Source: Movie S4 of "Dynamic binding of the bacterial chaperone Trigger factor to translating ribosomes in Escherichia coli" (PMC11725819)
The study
The authors track single molecules of Trigger factor (TF), a chaperone that binds ribosomes carrying a growing protein chain, inside living, growing E. coli, to measure how it binds and leaves ribosomes.

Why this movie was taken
It is an example of one TF trajectory. TF is fused to HaloTag, expressed from the chromosome, and sparsely labelled with the dye JFX549, so that about one molecule per cell is fluorescent. Cells grow as small colonies on an agarose pad at 37 °C. Single panel: greyscale fluorescence, with cell outlines (orange, from phase contrast). Each trajectory step is assigned by a 4-state hidden Markov model; the legend shows state 1 (yellow), state 2 (magenta) and state 3 (green), numbered from slowest to fastest diffusion. The small blue circle is not explained; it probably marks the detected dot. One image per 5 ms (3 ms illumination, 546 nm), played at 20 frames per second, 10 times slower than reality. Scale bar 1 µm.

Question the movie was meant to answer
How does a single TF molecule move in a living cell over time, and does its motion change?

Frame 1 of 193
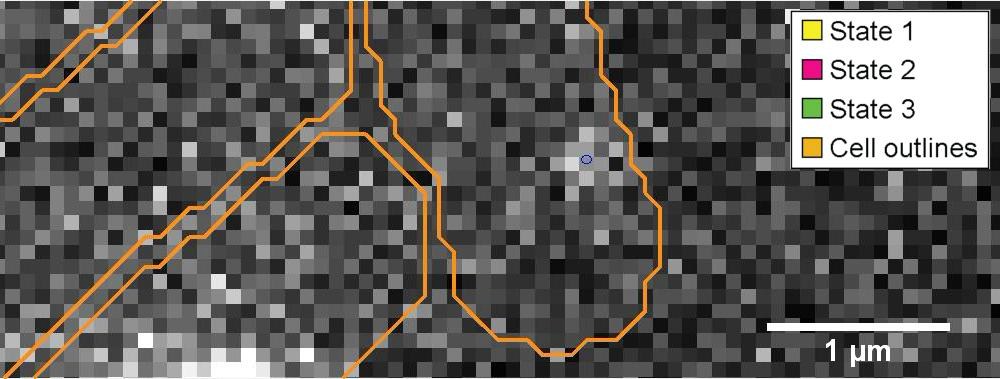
Trigger factor (TF) is the first chaperone to meet most new proteins in *E. coli*. It docks beside the ribosome's exit tunnel, shields the emerging chain, then lets go and diffuses until it binds again. Free TF is a small protein, even with HaloTag attached, and should cross a few tenths of a micrometre in one 5 ms interval. TF on a translating ribosome, often part of a polysome, should shift only a few hundredths. Mobility can therefore report binding and release without a separate ribosome label, although slow motion alone does not identify the partner, and TF can also stay on a nascent chain after leaving the ribosome.

At the start, a single labelled TF, marked by the circle, lies in the cytoplasm of one cell, roughly 1 µm from the rounded pole and closer to one side wall. Most of this cell's TF is unlabelled and unseen, so this molecule samples a much larger pool. The stronger signal in the neighbouring cell is probably other labelled TF. The dot is faint and spans a few pixels, and no step or state is drawn yet, so one position cannot tell whether TF is bound or free; the next displacements will.

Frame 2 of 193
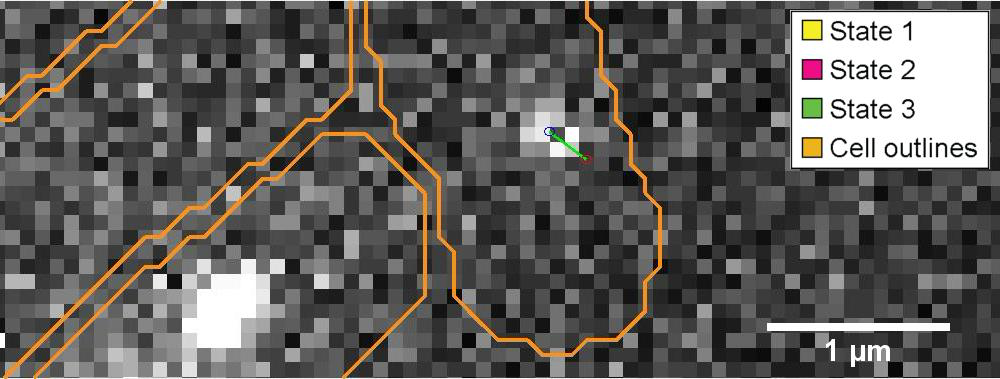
TF is moving freely through the cytoplasm rather than riding on a ribosome: in one 5 ms interval it shifts about 0.25 µm, away from the nearer side wall and toward the cell's midline, and the model assigns this step to state 3. Taken alone, such a step corresponds to roughly 3 µm²/s, plausible for a small HaloTag fusion in crowded cytoplasm and far too long for a translating ribosome or polysome. TF is therefore probably between clients, though a short released protein on TF would slow it only modestly and cannot be excluded. State 3 need not be the fastest, since the model has a fourth state that the legend omits.

Diffusion steps are random, so one displacement gives only a rough mobility, and its heading need not mean transport. In the neighbouring cell, the brighter labelled TF signal has also shifted by a few tenths of a micrometre, so it too looks mobile.

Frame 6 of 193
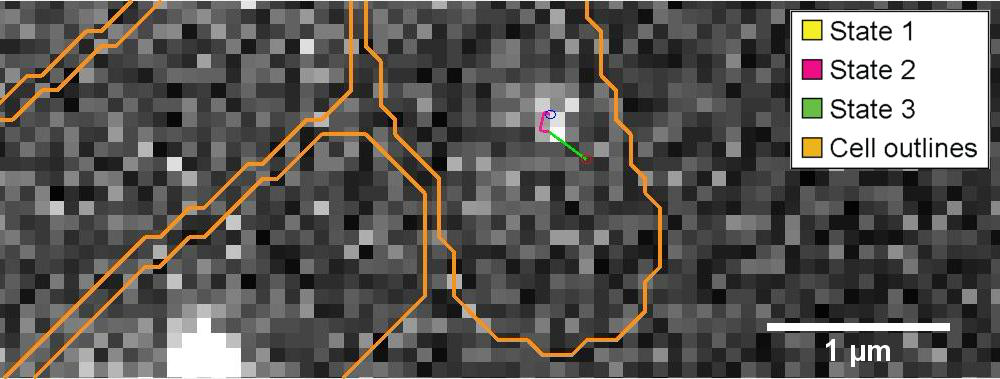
TF has slowed abruptly, as expected if it has just docked on a ribosome: after the fast opening step, all four displacements of the next 20 ms are assigned to state 2. Each is only a few hundredths of a micrometre, the longest about 0.1 µm, and TF ends within roughly 0.1 µm of where its fast step finished. That corresponds to an apparent mobility of 0.1–0.2 µm²/s, more than tenfold below the first step. Localization error inflates this, since the dot is faint, particularly in the third and fifth images.

Crowding alone would hardly slow a protein this small so suddenly, so TF has probably joined something much larger. Labelled ribosomal subunits in growing *E. coli*, most of them translating, average about 0.1 µm²/s, whereas free large subunits exceed about 0.35 µm²/s (PMC8986856). A translating ribosome therefore fits better than a free subunit, but a big non-ribosomal complex is not excluded. Only one fast step precedes the change, so its timing rests heavily on the model. In the neighbouring cell, labelled TF still makes an occasional quarter-micrometre jump.

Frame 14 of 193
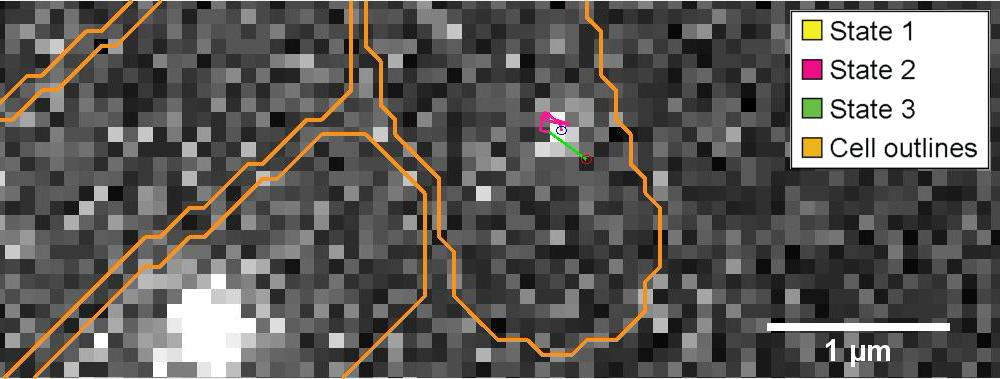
TF stays slow, so the sudden slowdown now looks like a sustained association rather than a few short steps by chance. All eight steps of this 40 ms are state 2, making about 60 ms of unbroken slow motion. TF wanders back and forth within a patch roughly 0.15 µm across and ends less than 0.1 µm from where its fast step stopped. A molecule diffusing as fast as that first step would typically have travelled some 0.8 µm by now.

Because TF's net shift has barely grown with time, much of the step-to-step jitter is probably localization error, and my earlier 0.1–0.2 µm²/s may be too high. That fits TF held on a ribosome or polysome, though the partner remains unseen. If TF is on a translating ribosome, only about one amino acid would be added in 60 ms, so a longer stay is needed to protect a growing chain.

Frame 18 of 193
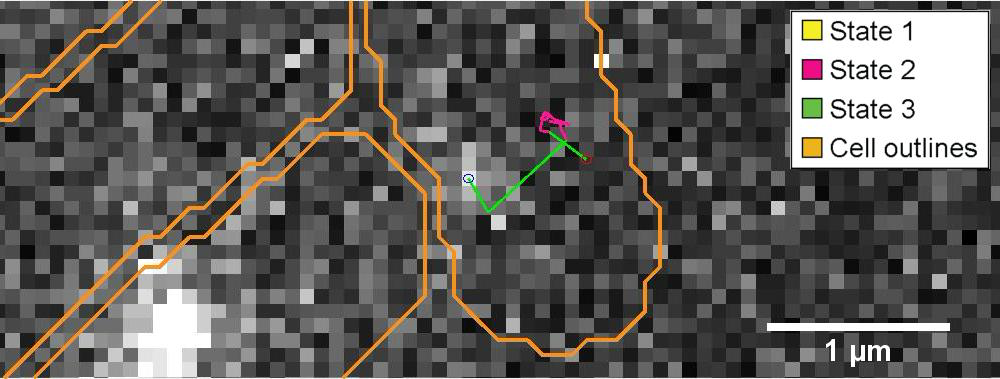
TF has let go of its large partner and is free in the cytoplasm again. The slow phase lasts one more state 2 step of about 0.06 µm. TF then makes three state 3 steps of roughly 0.28, 0.29 and 0.2 µm, carrying it some 0.6 µm across the cell in 15 ms, more than in the whole 65 ms slow phase. Together they give about 3 µm²/s, matching the opening step and making that first free assignment more credible.

The switch occurs within about one image, as expected if TF simply dissociates. The last step bends toward the cell's long axis, away from the pole, and still brings TF closer to the far side wall, to within about 0.2 µm; random diffusion alone could do that.

A 65 ms stay allows about one amino acid of elongation, so TF probably did not follow a chain through synthesis. In vitro, half-times of TF on ribosomes carrying 75-residue chains ranged from 0.06 to 1.7 s, and other assays gave about 10 s for docking on ribosomes (PMC11235164). This visit lies at the short end, so it may have been a probe of an unsuitable chain, though one event cannot show that.

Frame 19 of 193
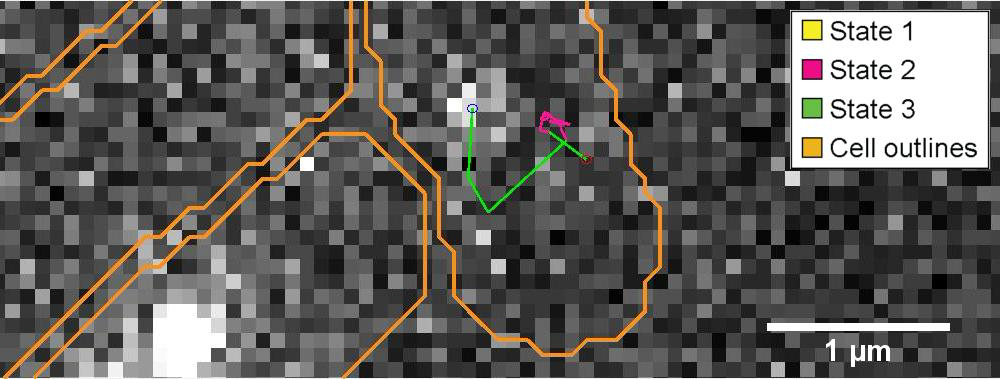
TF remains unbound and is still exploring the cytoplasm: its fourth consecutive state 3 step since release covers about 0.38 µm in 5 ms, the longest single displacement so far. The heading, already bent by the previous step, now runs along the cell's long axis, away from the pole. Such turning is expected of a random search for the next ribosome and gives no sign of directed transport.

This step alone would suggest about 7 µm²/s, but diffusive step lengths vary widely. Averaging the four steps after release gives roughly 4 µm²/s, slightly above my earlier estimate of 3 and still compatible with one freely diffusing state. It is no evidence for a switch into the faster fourth state.

TF is now about 0.4 µm from the patch where it was slow, so it has not promptly rebound there. In 20 ms it may have passed many ribosomes without a detectable stop, though encounters shorter than one image would go unseen.

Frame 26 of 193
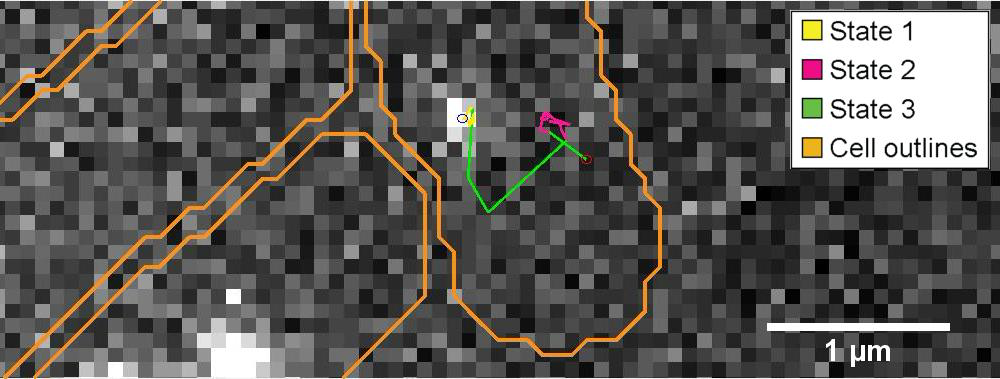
TF has been captured again after only about 20 ms of free diffusion, this time in state 1, the slowest of the model. Over 35 ms it stays within roughly 0.1 µm of where its last fast step ended, with a net shift of about 0.08 µm. At its recent free mobility it would typically have travelled some 0.7 µm. The site lies about 0.4 µm from the earlier slow patch, so TF has probably found a different partner.

State 1 could mean a translating ribosome held in a polysome, with state 2 a less constrained particle such as a single translating ribosome. Alternatively, the partner could be the same kind in both states, with TF held more stably in one than in the other; both readings are guesses. The distinction is weak here: individual steps, up to about 0.07 µm, resemble many state 2 steps and are near the likely localization error. Capture itself is better supported, because the change from free to slow is abrupt. It is too early to tell whether this is another brief probe or a stay on a nascent chain.

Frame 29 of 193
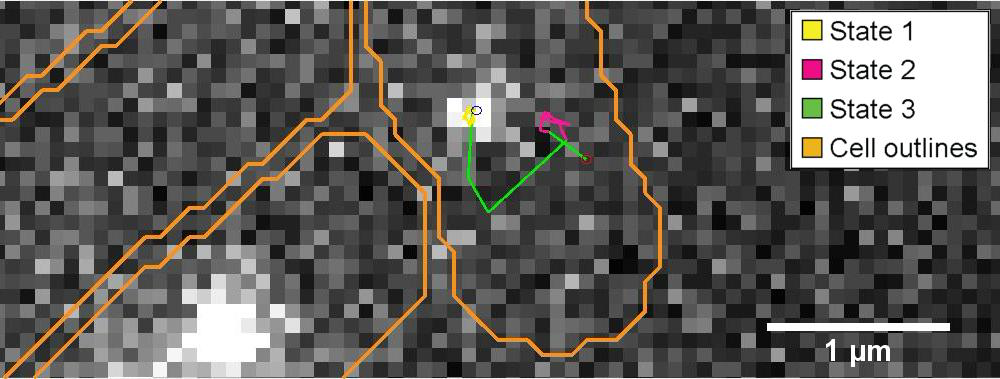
TF is still held by its second partner: it makes three more short steps of about 0.05–0.07 µm, and the path drawn around it remains state 1. This extends the slow stay to about 50 ms, approaching the roughly 65 ms of the first visit. The steps go out, partly back and out again, so the net shift is only about 0.09 µm in 15 ms. Most of that is probably localization error plus slight movement of the partner. A free TF at its earlier mobility would typically have travelled about 0.5 µm.

TF also forms a fairly compact spot, as expected if it barely moves during each 3 ms exposure. This supports binding independently of the state labels, though only weakly in such noisy images. A ribosome or polysome remains the likely partner, but the stay is still far too short to show that TF is accompanying a growing chain.

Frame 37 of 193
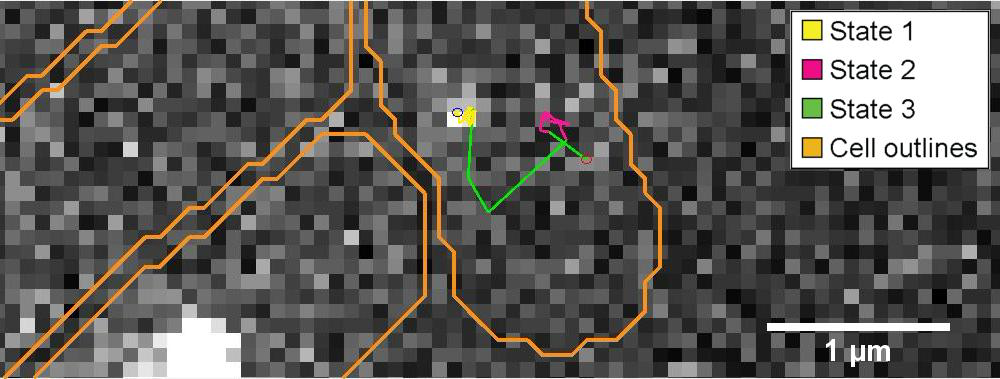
TF remains held by its second partner, and this stay has now outlasted the first. All the movement over another 40 ms is drawn as state 1, bringing the visit to about 90 ms, against roughly 65 ms before. TF shifts only about 0.1 µm, mostly early in the interval, and then jitters within a few hundredths of a micrometre. Free TF would typically have covered about 0.8 µm.

The net shift suggests an apparent mobility near 0.06 µm²/s, which lies between the roughly 0.02 µm²/s reported for polysomes in *E. coli* (PMC4488752) and the 0.1 µm²/s average of labelled ribosomal subunits. That is compatible with the polysome reading of state 1, though a single short path cannot identify the partner. The tight late positions also suggest localization error is smaller than I implied, so some of the earlier wander may be real movement of the partner.

Ninety milliseconds allows only about two amino acids of elongation, so whether TF is staying with a growing chain remains open.

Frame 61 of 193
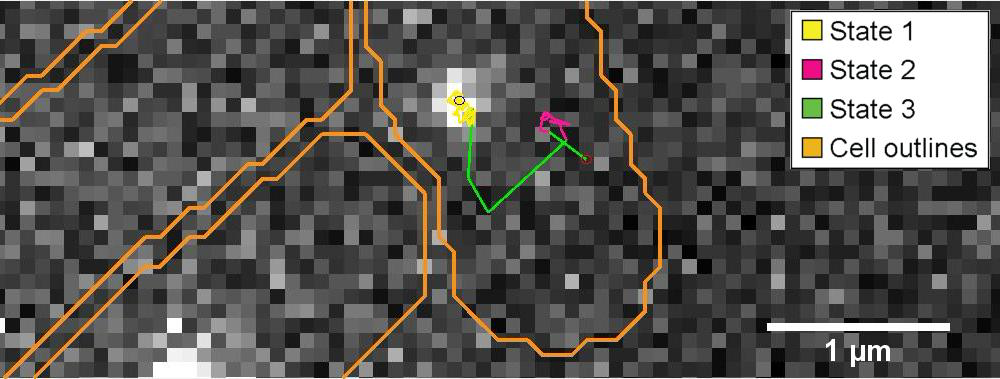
TF stays with its second partner throughout another 120 ms. All the newly drawn path is state 1, and the visit now totals about 210 ms, roughly three times the first. TF ends only about 0.07 µm from where this interval began and about 0.1 µm from where its last fast step ended. In 120 ms, free TF could have explored much of the cell's width.

The slow drift over the whole stay points to a mobility of perhaps 0.01–0.03 µm²/s, so my estimate of 0.06 was probably too high. This matches the roughly 0.02 µm²/s reported for polysomes in *E. coli* (PMC4488752), so a polysome fits without special restriction. Confinement by crowding remains possible, and a single path cannot identify the carrier.

A stay this long looks less like a brief probe and more like attachment to a ribosome with a suitable nascent chain. Even so, 210 ms allows only about three or four amino acids of elongation, so TF could be guarding part of a chain's synthesis, not all of it.

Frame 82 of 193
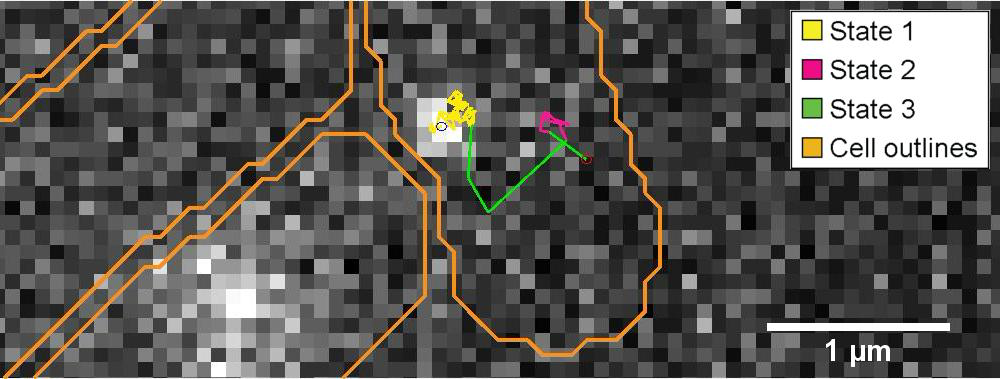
TF is still held by its second partner, and the pair is now wandering more widely, as expected if TF rides a large mobile particle rather than sitting on a fixed site. All the new path is state 1, bringing this visit to about 315 ms, nearly five times the first. Over the latest 105 ms TF moves back and forth toward the nearer side wall, ending about 0.17 µm from its previous position and also from its capture site. Free TF would typically have travelled well over 1 µm.

The whole stay still suggests roughly 0.02 µm²/s, consistent with a polysome, although TF has left its earlier tight patch, which weakens my suggestion of confinement by crowding. Sideways shifts of about 0.1 µm probably mix real motion with localization error.

Elongation could add about five amino acids in this time, so a nascent-chain engagement is increasingly plausible but unproven. Meanwhile, labelled TF in the neighbouring cell shifts about 0.3 µm within 15 ms, so mobile TF is readily detected here.

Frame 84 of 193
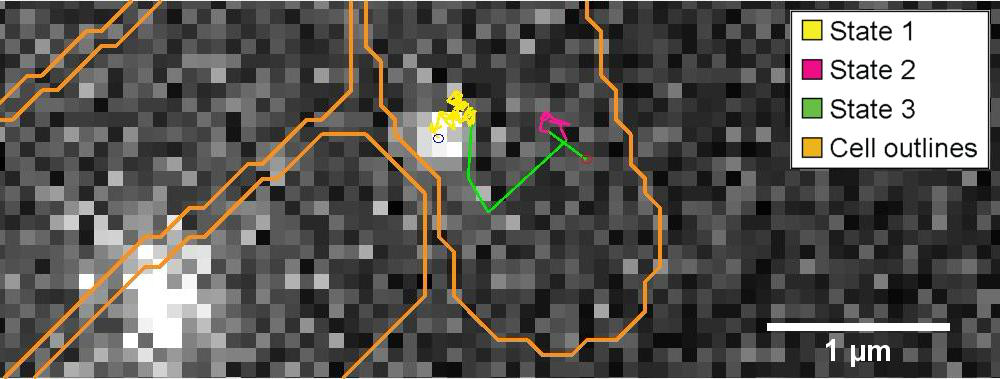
TF stays on its second partner, now for about 325 ms. It makes two more short steps of about 0.05 µm, one toward the nearer side wall and one toward the pole, for a net shift of only about 0.07 µm, while the path drawn so far remains state 1. Free TF would typically have moved about 0.4 µm in these 10 ms. Steps this small cannot separate drift of the carrier from localization error.

TF is now about 0.25 µm from where it was captured and roughly 0.15 µm from the cell outline. In *E. coli*, polysomes are enriched around and beyond the nucleoid, so a peripheral site would suit one, but this flat projection cannot show whether TF is near the membrane or above or below the nucleoid.

In the neighbouring cell, labelled TF shifts about 0.1 µm and then about 0.3 µm toward its own side wall. That last jump suggests unbound TF, although this signal has no assigned state and may include more than one molecule.

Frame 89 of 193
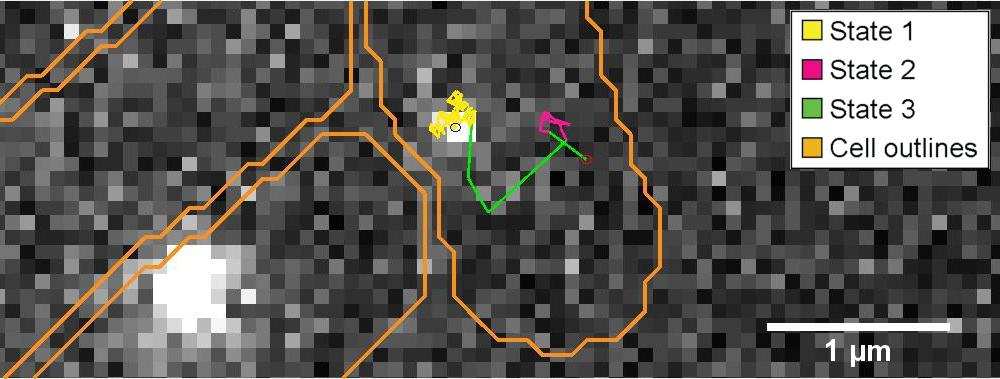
TF remains on its second partner, now for about 350 ms, and the pair has wandered back from the nearer side wall. Five short steps of roughly 0.04–0.1 µm carry TF about 0.1 µm back toward the cell interior, to within about 0.15 µm of where it was captured, and the newly drawn path stays state 1. The excursion toward the wall therefore led to no lasting peripheral attachment. A slowly diffusing carrier such as a polysome explains the return, with localization error contributing to each step.

In the neighbouring cell, labelled TF gives a spread, faint signal for about three images, then a compact, bright spot that barely moves between the last two. Its total light hardly changes, so the same label is first spread and then concentrated. That is what a mobile TF would look like if it were captured, since free diffusion smears light during the 3 ms exposure, while binding concentrates it. Two images cannot establish binding, and movement into focus would look similar.

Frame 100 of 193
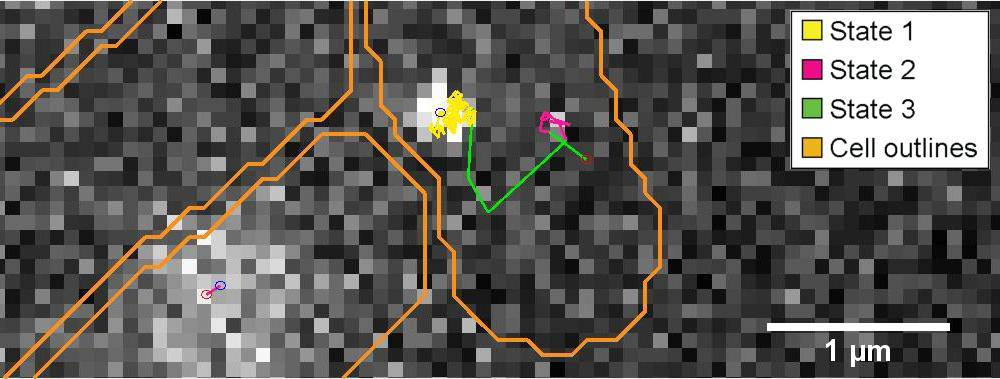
TF is still held by its second partner, a stay now of about 405 ms and roughly six times the first. All the new path is state 1: TF wanders back and forth for 55 ms and ends about 0.1 µm farther from the pole, hardly nearer the side wall and within 0.2 µm of its capture site. That still gives about 0.02 µm²/s, consistent with a slow carrier such as a polysome. Elongation could add roughly six or seven amino acids in this time, so TF may be guarding a growing chain, but the chain is unseen.

In the neighbouring cell, the compact signal spreads within about 20 ms and stays diffuse, so my suggestion of capture there needs correcting: any binding was at most fleeting. The spread looks too wide for one freely diffusing TF in a 3 ms exposure, so defocus or several labelled molecules probably contribute. A newly drawn step of about 0.09 µm there is assigned state 2, but localization in such diffuse light is too uncertain to establish binding.

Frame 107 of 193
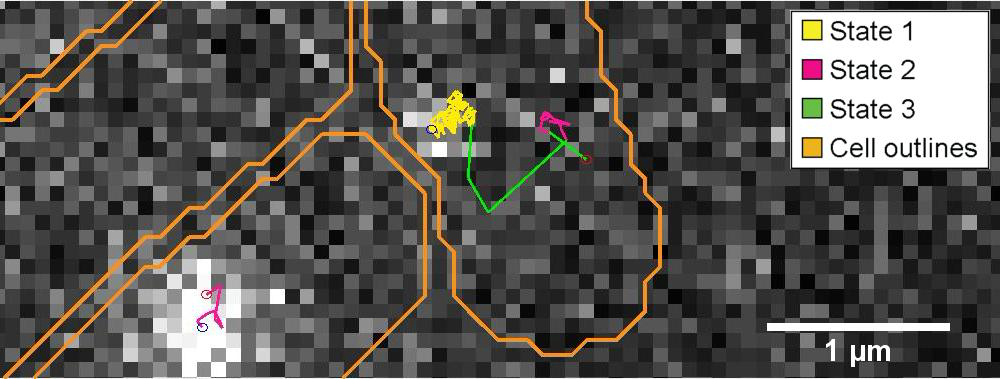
TF remains with its second partner, now for about 440 ms. The added path is still state 1, and over 35 ms TF moves back and forth for a net shift of only about 0.1 µm, where free TF would typically have travelled about 0.7 µm. Its signal is mostly fainter than at the start of this interval, so these positions are less certain; slight defocus or dye flicker could explain that without release.

In the neighbouring cell, labelled TF now looks slow. All its steps are state 2, roughly 0.05–0.1 µm each, and it has shifted about 0.2 µm in 40 ms. My earlier conclusion that binding there was at most fleeting was therefore too firm. A slow TF complex drifting in and out of focus would explain why the light spreads, then tightens and brightens in the last image. Several molecules sharing one broad signal could also appear slow because their motions average out, so binding remains unproven.

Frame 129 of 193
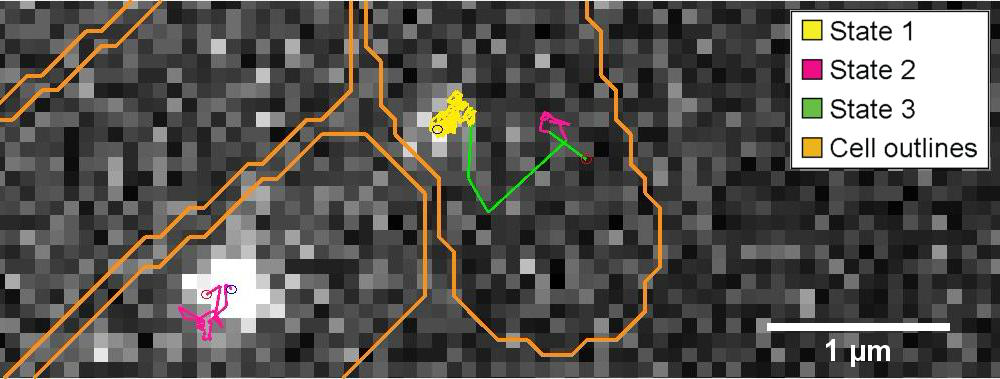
TF stays on its second partner for another 110 ms, bringing this visit to about 550 ms, roughly eight times the first. The path remains state 1, and TF ends only about 0.03 µm from where the interval began. Its light fades and returns at nearly the same place, so the fading noted earlier did not mark release. The overall mobility is still about 0.02 µm²/s, consistent with a polysome. Elongation could add about nine amino acids in this time, which fits TF guarding a nascent chain, although that chain remains unseen.

In the neighbouring cell, labelled TF remains in state 2 for about 150 ms. It wanders around a patch, then shifts about 0.2 µm in the last 20 ms. It therefore roams more than the state 1 molecule, perhaps on a less constrained carrier such as a single translating ribosome. Its changing brightness and possible overlap of several molecules keep that a guess.

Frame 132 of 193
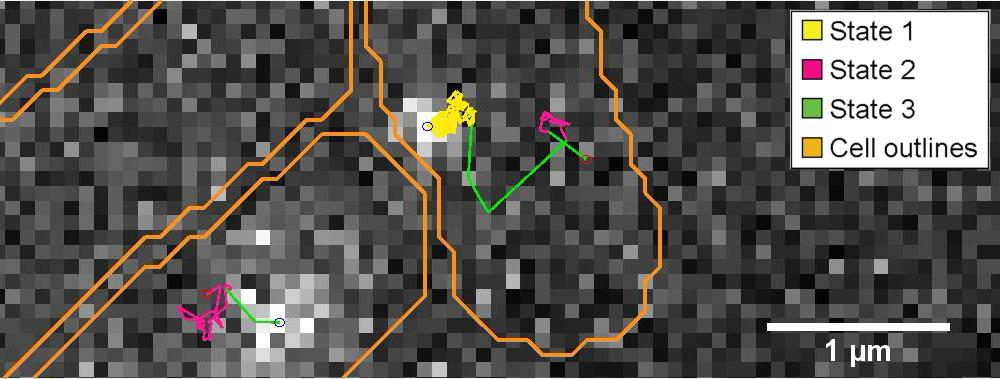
In the neighbouring cell, labelled TF has probably let go of its slow partner. After at least 155 ms in state 2, it makes two state 3 steps of about 0.23 and 0.13 µm, moving some 0.35 µm in 10 ms. Its compact, bright signal broadens with the first step and is much dimmer and scattered by the second, as expected if a freed TF smears its light during each exposure and perhaps leaves focus. This abrupt change strengthens the view that TF was bound before. However, the two steps average only about 2 µm²/s, and a shift between overlapping molecules could also mimic release. The earlier spreading of this signal came without state 3 steps.

Meanwhile, the first TF is still held by its second partner, now for about 565 ms. Its steps are 0.07 µm or less, leaving it about 0.15 µm from the nearer side wall, still within the slow wander of a polysome-like carrier.

